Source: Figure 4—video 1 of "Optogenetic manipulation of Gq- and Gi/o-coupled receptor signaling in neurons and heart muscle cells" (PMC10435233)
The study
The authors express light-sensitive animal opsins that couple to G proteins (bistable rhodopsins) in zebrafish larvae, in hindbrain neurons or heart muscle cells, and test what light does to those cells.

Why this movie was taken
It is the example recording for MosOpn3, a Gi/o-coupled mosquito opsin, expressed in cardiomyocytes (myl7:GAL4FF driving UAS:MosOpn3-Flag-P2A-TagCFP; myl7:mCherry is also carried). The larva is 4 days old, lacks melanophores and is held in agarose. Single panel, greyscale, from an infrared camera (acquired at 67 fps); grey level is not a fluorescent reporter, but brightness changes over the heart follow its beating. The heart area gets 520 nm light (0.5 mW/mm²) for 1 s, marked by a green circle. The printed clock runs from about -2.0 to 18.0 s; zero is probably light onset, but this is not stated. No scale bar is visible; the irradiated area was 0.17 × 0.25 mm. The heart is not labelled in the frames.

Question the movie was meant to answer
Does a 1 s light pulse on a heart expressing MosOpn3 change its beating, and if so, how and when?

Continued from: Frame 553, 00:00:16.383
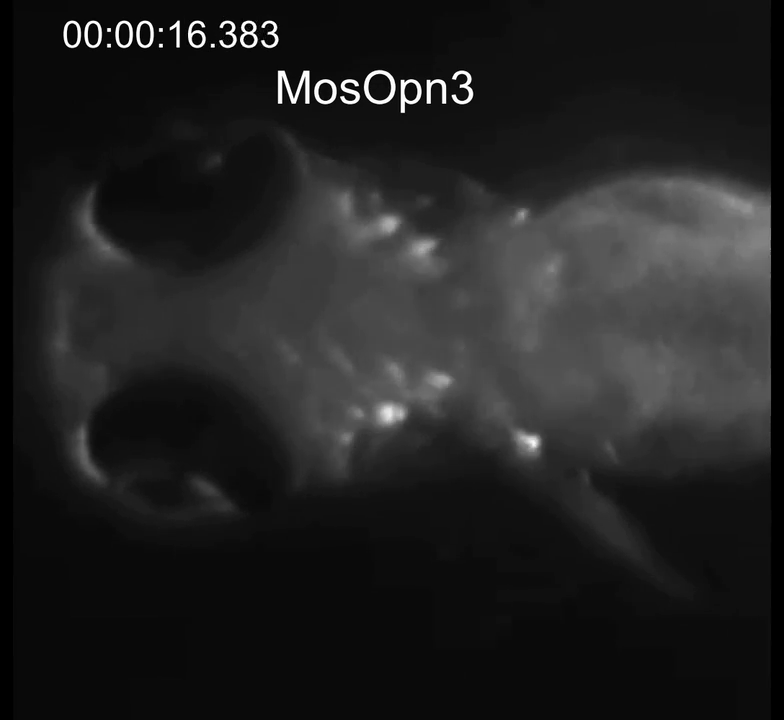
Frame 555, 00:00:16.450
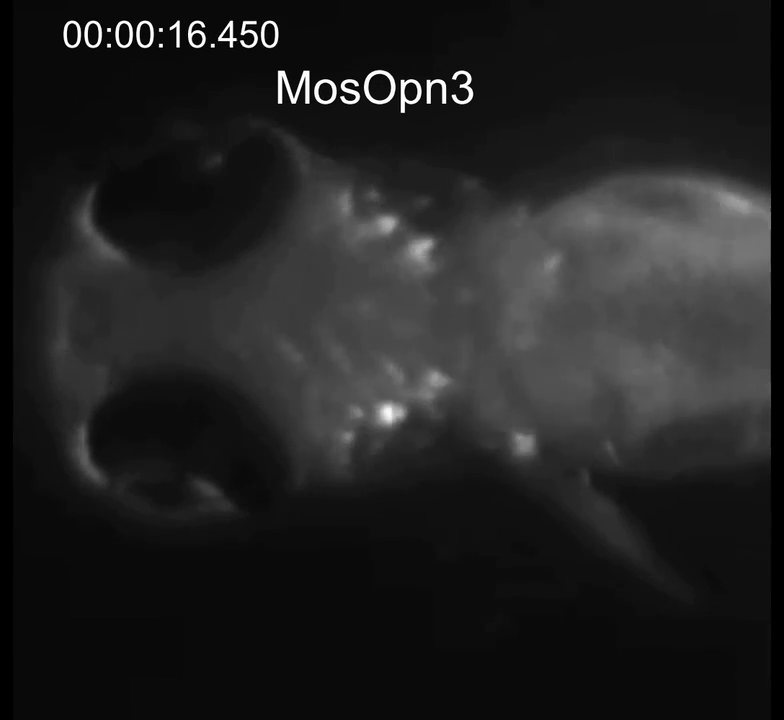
The larva now moves its trunk, probably because axial muscle on one side is contracting and bending or rolling the body. In 66 ms the flank on the side of the visible pectoral fin darkens and draws inward behind the fin, the opposite flank brightens along its edge, and the bright points at both fin bases dim. The eyes and fin blade hold still, as expected if the agarose grips the head more firmly than the trunk.

The gill and shoulder movement in my last note may therefore have been the start of this body movement instead of a separate ventilatory act. Spinal motor neurons, which myl7 should not target, can drive such a bend whatever the heart is doing. Its trigger is unknown; light ended 15 s earlier, so a direct startle is unlikely.

The pale band in front of the yolk stays nearly in place, and small changes there could come from the bend. Heartbeats cannot be separated from body movement until the larva settles.

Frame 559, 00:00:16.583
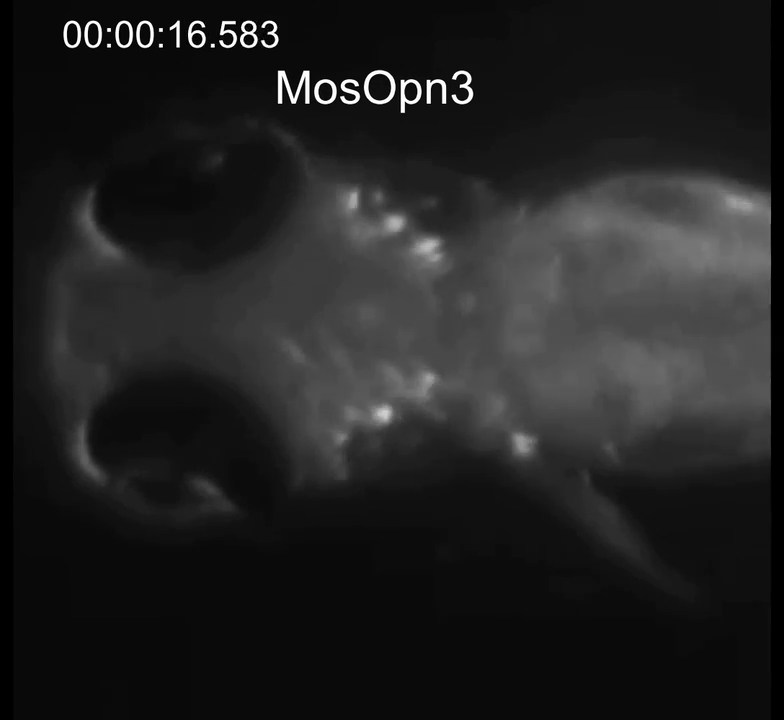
The larva twists again, probably because trunk muscle contracts or relaxes more on one side than the other. The gill region moves little from 16.45 to 16.52 s. By 16.58 s the bright gill points on the visible-fin side have shifted toward the head and those on the opposite side toward the tail, while the fin base stays put and the eyes move little. Paired gill muscles working together should move both sides alike, so this step fits a slight turn or roll better than ventilation.

In larval swimming generally, spinal circuits excite one side while inhibitory commissural neurons silence the other, then switch. The pause and opposite shifts could reflect such a switch or elastic recoil in the agarose. Glimpses 66 ms apart can miss whole swimming cycles, so a rhythm cannot be claimed.

The pale band in front of the yolk persists, and a bright streak at one end fades as the body turns. That is not independent evidence of a heartbeat, so no further beat can be read during this turn.

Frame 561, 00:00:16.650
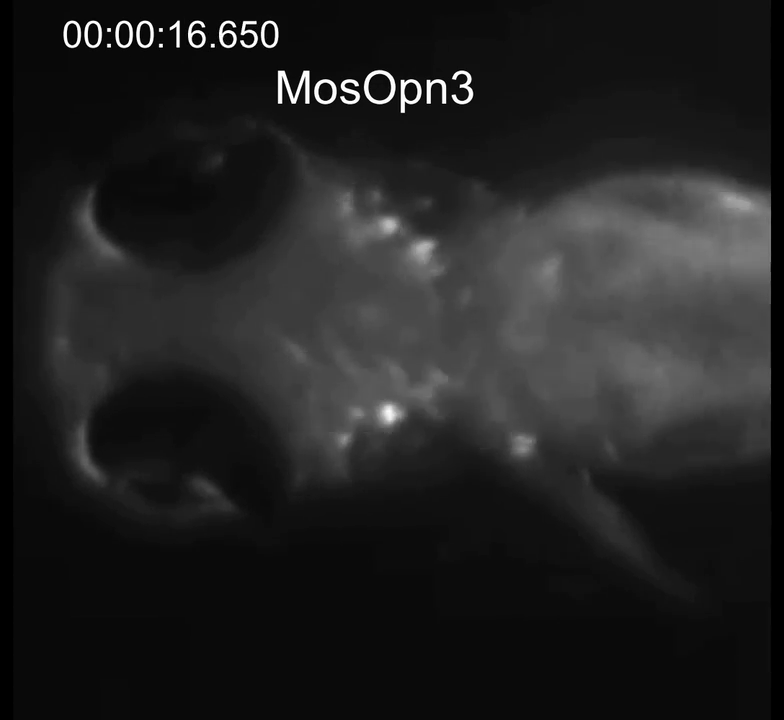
The larva now turns back the other way, so its trunk muscles, or recoil of the agarose, have reversed the twist described last time. Gill points on the visible-fin side shift toward the tail and those on the opposite side toward the head, each undoing the previous step, while the eyes and fin base stay nearly put. The flank behind the visible fin darkens again, as in the first bend at 16.45 s.

This return makes side-to-side alternation more plausible than a single bend and relaxation. In larvae generally, swimming and slower struggling both alternate the two sides through spinal circuits, but glimpses 66 ms apart cannot give the true frequency or separate them.

The bright streak at one end of the pale band faded with the last turn and reappears, broader, with this one. That ties it mainly to body orientation, though a contraction beneath is not excluded. The moving trunk shows that skeletal muscle can still contract; it says nothing about how far MosOpn3's hold on the heart has eased.

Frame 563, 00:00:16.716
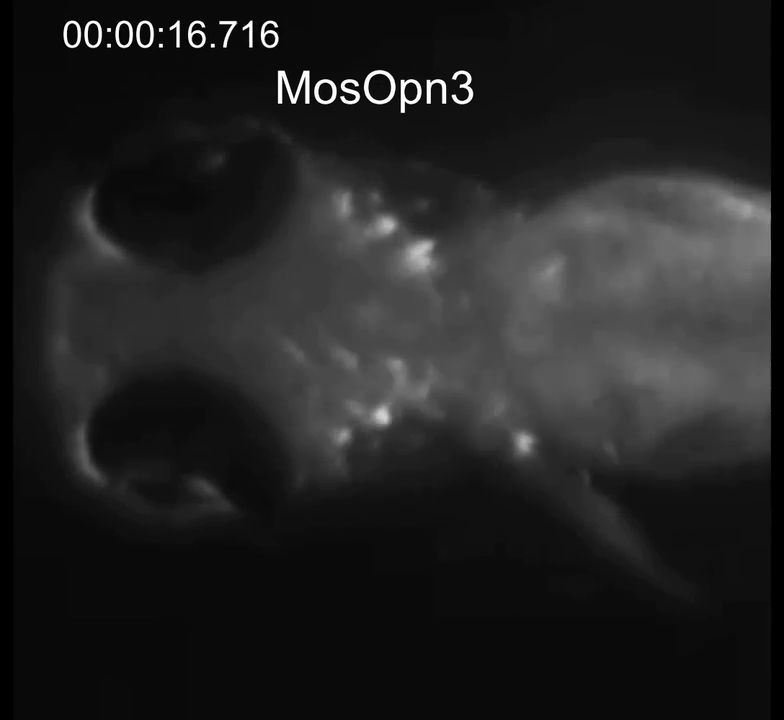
The larva's gill region now moves toward the head on both sides together, so this step is less like the side-to-side twist of the last two intervals. The gill points shift headward on each side in 66 ms, more on the visible-fin side, while the eyes and fin blade hold still and the fin base becomes sharper and brighter. That broadly reverses the tailward shift at 16.38 s. Trunk muscle may be relaxing and letting the agarose push the body straight, or paired jaw and gill muscles may be pulling or recoiling. My suggestion at 16.45 s that the earlier shift merely began the trunk bend is therefore less secure, since gill and trunk muscles may both be active.

The pale band in front of the yolk and its bright streak stay almost in place while the gills move. Tissue ahead of the band brightens slightly, but with the gills moving so close by this cannot be assigned to the heart.

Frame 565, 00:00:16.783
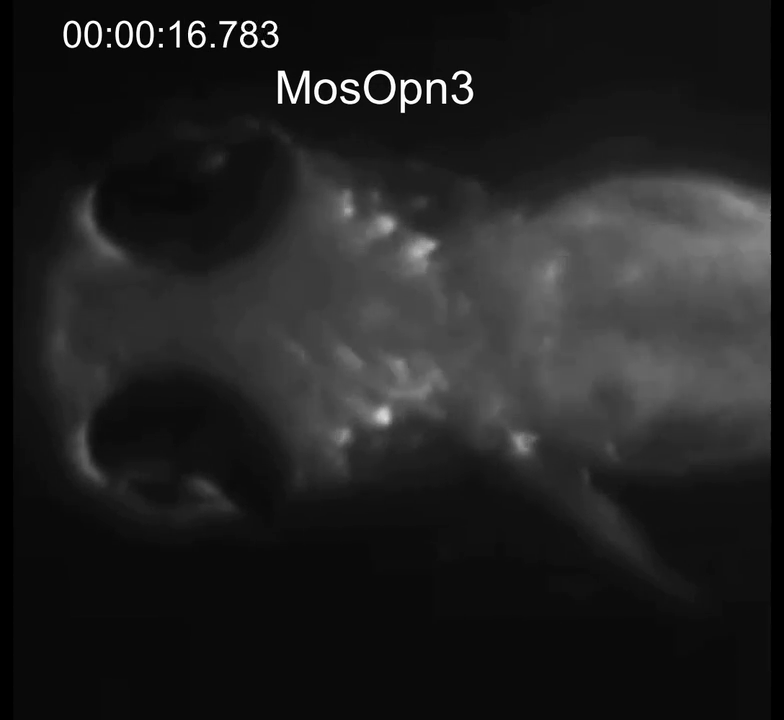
The larva's trunk is probably still rolling or bending, while its head and shoulder stay nearly fixed. In 66 ms the flank behind the visible fin darkens and its lit edge draws inward, much as at 16.45 and 16.65 s, but the eyes, fin blade and fin base barely move. A dark round area inside that flank becomes much clearer, perhaps because the roll brings a deeper organ into view. Fine texture also sharpens across the gills and the fin base, so part of this is refreshed compression.

The pale band in front of the yolk becomes longer and narrower, and the tissue ahead of it goes on brightening. A contracting chamber could reshape this way, but so could a relaxed one being squeezed: trunk muscle can generally push venous blood toward the heart. Stretch of the pacemaker region speeds beating in isolated adult zebrafish hearts [PMC8919049], so such filling might help a heart whose brake is already weakening. One change during body movement cannot show a beat.

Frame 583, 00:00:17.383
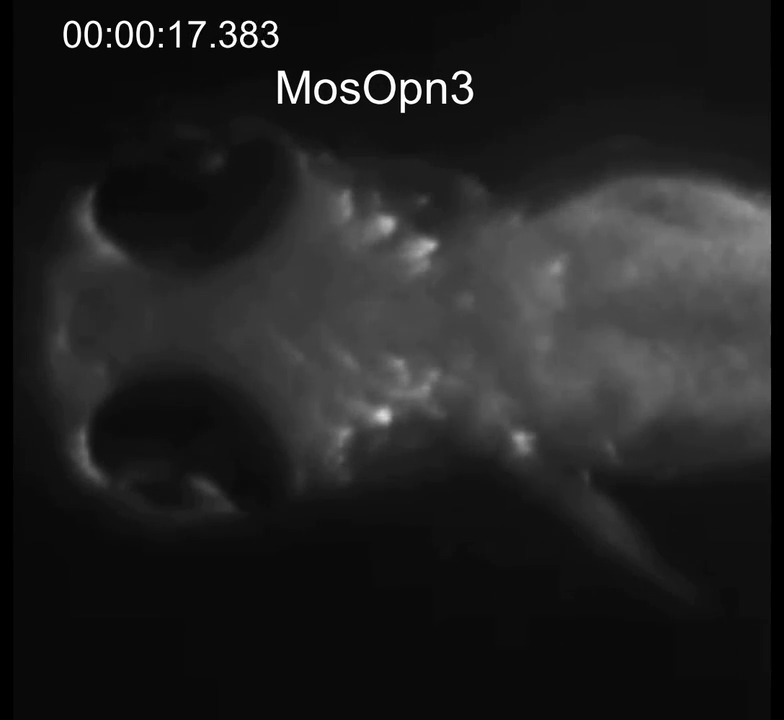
The heart makes its fourth beat, and this one comes with the body still. Trunk movement ends first: the gills make one more small shift by 16.92 s and from 17.05 s hold almost still, as expected once trunk muscle relaxes and the agarose holds the body. The twitching of the gills and fin base that began near 9.5 s has also stopped.

From 17.32 to 17.38 s the strip in front of the pale band turns paler while the midline tissue between the gills darkens, the pattern of the beats near 10.3, 13.85 and 16.3 s. No skeletal movement accompanies it, so a tug from gills or trunk can be set aside. Midline tissue also brightened to a peak at 16.85 s and faded by about 17.1 s, but the body was still settling then, and that change looked different from a beat.

The interval from the third beat is about 1.1 s, after 3.6 and 2.5 s, unless a beat was hidden by the body movement. Pacemaker cells are therefore probably reaching threshold sooner each time as Gi/o signalling fades. The trunk movement could also have hastened this beat by pushing blood into the heart, but the intervals were already shortening before it.

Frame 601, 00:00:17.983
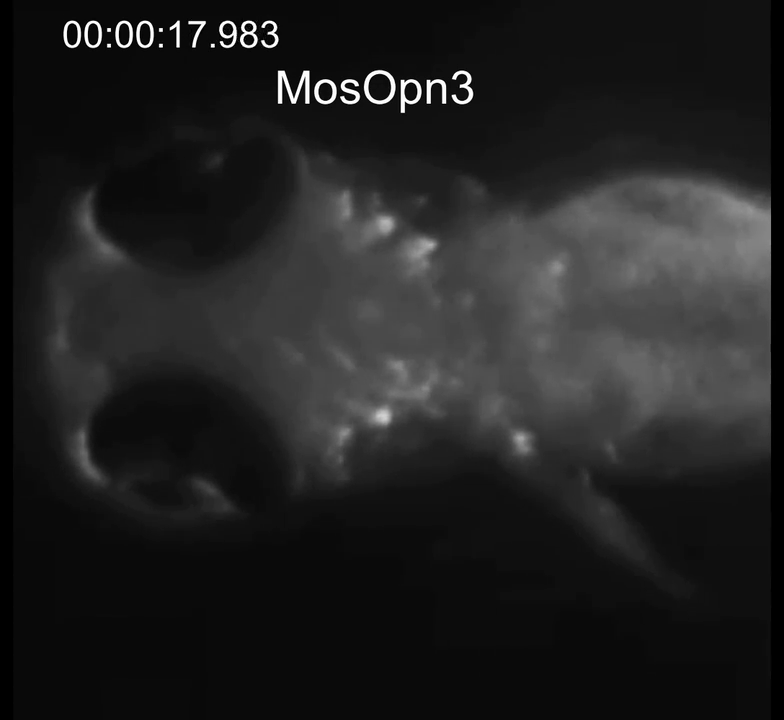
The heart completes its fourth beat and is again quiet as the recording ends, almost seventeen seconds after light-off. The midline tissue between the gills is darkest at 17.45 s and returns toward its resting look by about 17.65 s, while the strip in front of the pale band has darkened again by 17.52 s. The faint spot that becomes clearer between the gills by 17.6 s is this return. No fifth beat follows by 17.98 s, which is unsurprising when the last interval was about 1.1 s.

MosOpn3's brake is thus easing but not gone. Beating stopped between about 0.5 and 0.75 s after light onset, paused for about 9.7 s, and has resumed as single beats at intervals of about 3.6, 2.5 and 1.1 s, still far slower than the 0.23 s before light. Progressive return fits gradual quenching of active MosOpn3 and closing K⁺ channels, though recovering cAMP would give a similar course. Full recovery is not shown, and blaming the opsin instead of light itself needs irradiated siblings lacking MosOpn3.

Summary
A larval zebrafish heart is driven by pacemaker cells whose impulse spreads through atrium and ventricle. Gi/o signalling can silence it, in other hearts mainly by Gβγ opening K⁺ channels and by lowering cAMP. MosOpn3 puts that brake under light control in the cardiomyocytes themselves.

From -2.0 s to clock zero, midline tissue between gills and yolk cycled at about 4.4 beats per second. The light marker was on from about 0 to 1 s. Beats came at 0.25 and 0.52 s, then stopped while the light was still on. No beat appeared for about 9.7 s, while a pale band in front of the yolk brightened, quickly at first and then more slowly, and the strip ahead of it darkened, perhaps as relaxed chambers filled. From about 9.5 s the gills and a fin base twitched irregularly. Single beats then returned near 10.3, 13.85, 16.3 and 17.35 s, each passing from the tissue near the yolk to the tissue between the gills in about a tenth of a second where it could be read. The trunk moved from 16.4 to about 16.9 s, and the last beat came with the body still. Slowly quenched, bistable MosOpn3 probably explains both the pause and the gradual return.

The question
Largely answered for this larva. A 1 s light pulse was followed by cardiac arrest beginning about 0.5 to 0.75 s after light onset, before the light ended. The heart gave no beat until about 10.2 s, some nine seconds into the dark, and then began to recover as isolated beats at intervals of about 3.6, 2.5 and 1.1 s. At 17.98 s it was still well below its starting rate, so full recovery is not seen. The evidence is the regular midline cycle before light, its disappearance, and four later events with the same place and order. The heart is not labelled, and body movement from 16.4 to about 17 s could hide a beat. In a separate calcium recording of a MosOpn3 heart from the study, activity also restarted as single events at shortening intervals, though under continuous light. One larva without an opsin-free control cannot show that MosOpn3, not light itself, caused the arrest.

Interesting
1. The heart stopped abruptly but returned through single beats at shortening intervals. A fast rise and slow decay of one Gi/o signal, crossing a firing threshold twice, would give this. Confidence is moderate: there are only four beats, one overlapped by body movement. Voltage imaging of pacemaker and working muscle during recovery would show whether pacemaker slopes steepen steadily or whether conduction is what recovers.

2. The pale band changed throughout the pause, at a falling rate. Relaxed chambers may have filled as arterial and venous pressures evened out. Confidence is low to moderate, although chambers enlarge during MosOpn3 arrest in another recording of the study. Imaging labelled blood cells and chamber walls in the same heart would test it.

3. Gills and fin base began twitching about 8.5 s after light-off, shortly before the first beat, and stopped after a trunk movement near 16.4 s. Skeletal muscle clearly still worked; spontaneous movement or a response to lost blood flow or low oxygen are possible. I am confident of the movement and not of its cause. Comparing its timing in many arrested larvae and opsin-negative siblings, at different oxygen levels, would test this.

